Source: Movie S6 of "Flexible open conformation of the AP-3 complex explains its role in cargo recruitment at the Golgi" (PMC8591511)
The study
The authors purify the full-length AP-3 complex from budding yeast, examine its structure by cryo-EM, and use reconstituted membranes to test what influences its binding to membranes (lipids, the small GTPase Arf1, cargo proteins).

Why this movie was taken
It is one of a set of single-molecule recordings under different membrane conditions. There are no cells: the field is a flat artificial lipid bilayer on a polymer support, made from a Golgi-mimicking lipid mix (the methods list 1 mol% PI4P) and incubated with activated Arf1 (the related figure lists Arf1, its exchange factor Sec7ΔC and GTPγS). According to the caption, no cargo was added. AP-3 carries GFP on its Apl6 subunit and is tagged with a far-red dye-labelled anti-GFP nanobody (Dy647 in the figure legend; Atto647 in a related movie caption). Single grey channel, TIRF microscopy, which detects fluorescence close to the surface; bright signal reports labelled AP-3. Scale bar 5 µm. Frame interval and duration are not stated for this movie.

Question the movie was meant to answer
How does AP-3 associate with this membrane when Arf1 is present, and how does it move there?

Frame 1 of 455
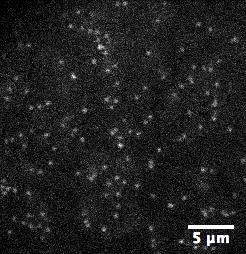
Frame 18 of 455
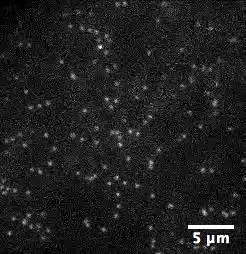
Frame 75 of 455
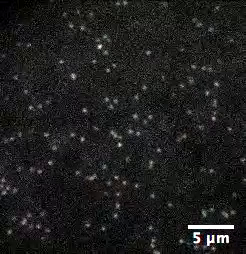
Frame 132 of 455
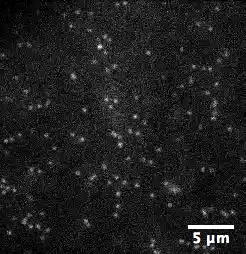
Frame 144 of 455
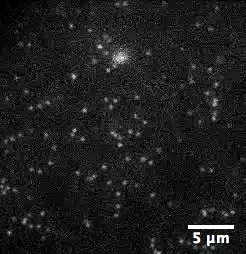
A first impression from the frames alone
Membrane-held AP-3 is almost completely immobile with no cargo present. More than 80 of the opening sites are lit at both ends, with typical drift of only about 0.05 µm, and new complexes are held where they first appear. A protein held only by fluid lipid or by a freely diffusing myristoylated Arf1 should roam. AP-3 may be gripping several Arf1 and PI4P molecules, Arf1 may itself be clustered or stuck, or the complexes may touch the polymer through defects. If the grip is biological, Arf1 would be changing the way AP-3 engages the membrane as well as its amount.

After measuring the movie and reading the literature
AP-3 held by Arf1 without cargo stays still
In one movie, 160 of 163 longer tracks of the coat protein AP-3, bound to an artificial membrane with Arf1 but no cargo, stayed within about 0.2 micrometres, but the few AP-3 spots without Arf1 and much of the cargo alone were also still, so what holds them is untested.

What holds AP-3 here was not tested: labelled Arf1, a lipid dye, inactive Arf1 and nanobody alone are all missing. What can be checked is whether AP-3 moves, and it does not. AP-3 is a cargo adaptor that works with Arf1 and PI4P at the Golgi; in Movie S6 it sits on a Golgi-lipid bilayer with activated Arf1 and no cargo. Of 163 longer tracks, 160 stay within 0.2 µm radius of gyration and 151 within 0.1 µm, and 28 of 29 lasting late arrivals hold their place. Start and end positions agree to about 13 nm after drift correction. The reader's 'more than 80' is a little high: 72 to 78 of 124 initial sites remain lit. The search can find motion: 20 synthetic wandering spots raised long off-site tracks from 4 to between 14 and 77. Most spots behave like single dyes: 41 of 46 losses come from near their initial brightness.

The cause is open. Persistent spots are about 13 times denser than in S5 without Arf1 (119 against 9 in similar areas), the same direction as Fig. 7B, so the Arf1 mix matters for number. But all 9 of the 9 S5 spots are fixed too; this test picks lasting spots, so it cannot say whether other AP-3 moved there. Movie S8, of the cargo Vam3 alone, has 74-78% static localizations, with 55% of initial spots matched at the end, next to molecules that roam. This kind of supported membrane can therefore fix proteins without AP-3 or Arf1. Pinning at imperfections or on the support is my best guess for S6, but S6 has no transmembrane protein, so that is inference. A real grip through several Arf1 and PI4P contacts remains possible; a mammalian AP3 coat is joined by ARF1 dimers.

The paper displays the crisp points in Fig. 7A c but plots only density, and discusses immobility only with cargo. The supplements add no mobility data. AP-3 on Vam3 in S7 is less static (58% against 94%), but differs in dye, rendering and perhaps timing. What is left as new is a count and a caution: in these movies AP-3 is immobile without cargo and much Vam3 is immobile without AP-3, so immobility alone does not show cargo trapping. The paper's before-and-after comparison of Vam3 is not refuted by this. I rate it as real, mostly technical and of modest interest.

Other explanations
1. Biological grip: AP-3 bridging several Arf1 and PI4P, or Arf1-linked oligomers (about 25%). For: number depends on the Arf1 mix; long residence; ARF1 dimers join AP3 in a mammalian coat. Against: 122 of 125 initial spots are below 1.6x median brightness and 41 of 46 losses look like one-dye loss, so no sign of labelled oligomers, though unlabelled Arf1 or dark partners are invisible; contact with fluid lipids would be expected to slow rather than fix (inference; PTEN slows with more PI(4,5)P2). Untested directly.
2. Arf1 aggregated or stuck, AP-3 merely reporting it: a sub-case of the best guess, not separable.
3. Nanobody or dye stuck to the surface (about 10%). Against: only 9 spots in S5 under the same labelling; preparation quality could differ. No nanobody-only control.
4. This membrane not fluid or not continuous (about 10%). Untested; nothing clearly mobile is seen in S6 to prove fluidity.
5. Codec, drift or tracking artefact (<2%): no repeated frames, drift <0.5 px, injected motion recovered.

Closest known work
Nearest: PMC8591511 (source, opened): same movie; number of spots plotted, crisp points displayed, immobility claimed only with cargo. Left as new: the measured statement that 160 of 163 AP-3 tracks are fixed without cargo, and that Vam3 alone has a large static fraction.
PMC13178560 (opened, keyword passages): mammalian AP3 coat joined by ARF1 dimers with cargo and PI(3,5)P2; offers a mechanism, but structures of tubules, not mobility.
PMC7048775 (opened, keyword passages): PTEN single molecules on bilayers bind longer and diffuse more slowly with more PI(4,5)P2; same assay kind, slowed rather than fixed.
PMC7847308 (opened, keyword passages): HOPS/Ypt7 on graphene-supported monolayer; says diffusion is impaired there; a related support effect, different surface.
PMC8147626 (search abstract only): submicron domains in PI-containing supported bilayers.

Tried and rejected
Codec freezing, drift, repeated frames: rejected as cause. Hidden mobile AP-3: no comparable population up to about 2 µm²/s, but 4 off-site tracks remain. Site clustering: none. First S4/S5 tracking gave compression noise, including S5 85% of tracks above 0.2 µm; the S5 'static fraction' of 13% is likewise noise-dominated because it averages 42 detections per frame where only 1-9 persistent spots exist. Both go numerically against my reading and were replaced by the persistent-spot test, which selects for spots that stay and so cannot see mobile AP-3 in S5. S4 gave 65% persistence and 34 nm shifts, unreliable. Mean MSD in S6 rises to 0.032 µm² at 300 frames against a flat median; 3 wider tracks show steps of 0.3-0.4 µm, consistent with linking to neighbours but not proven. A check failed (memory). Unbinding rate cannot be separated from bleaching; frame interval of S6 not stated.

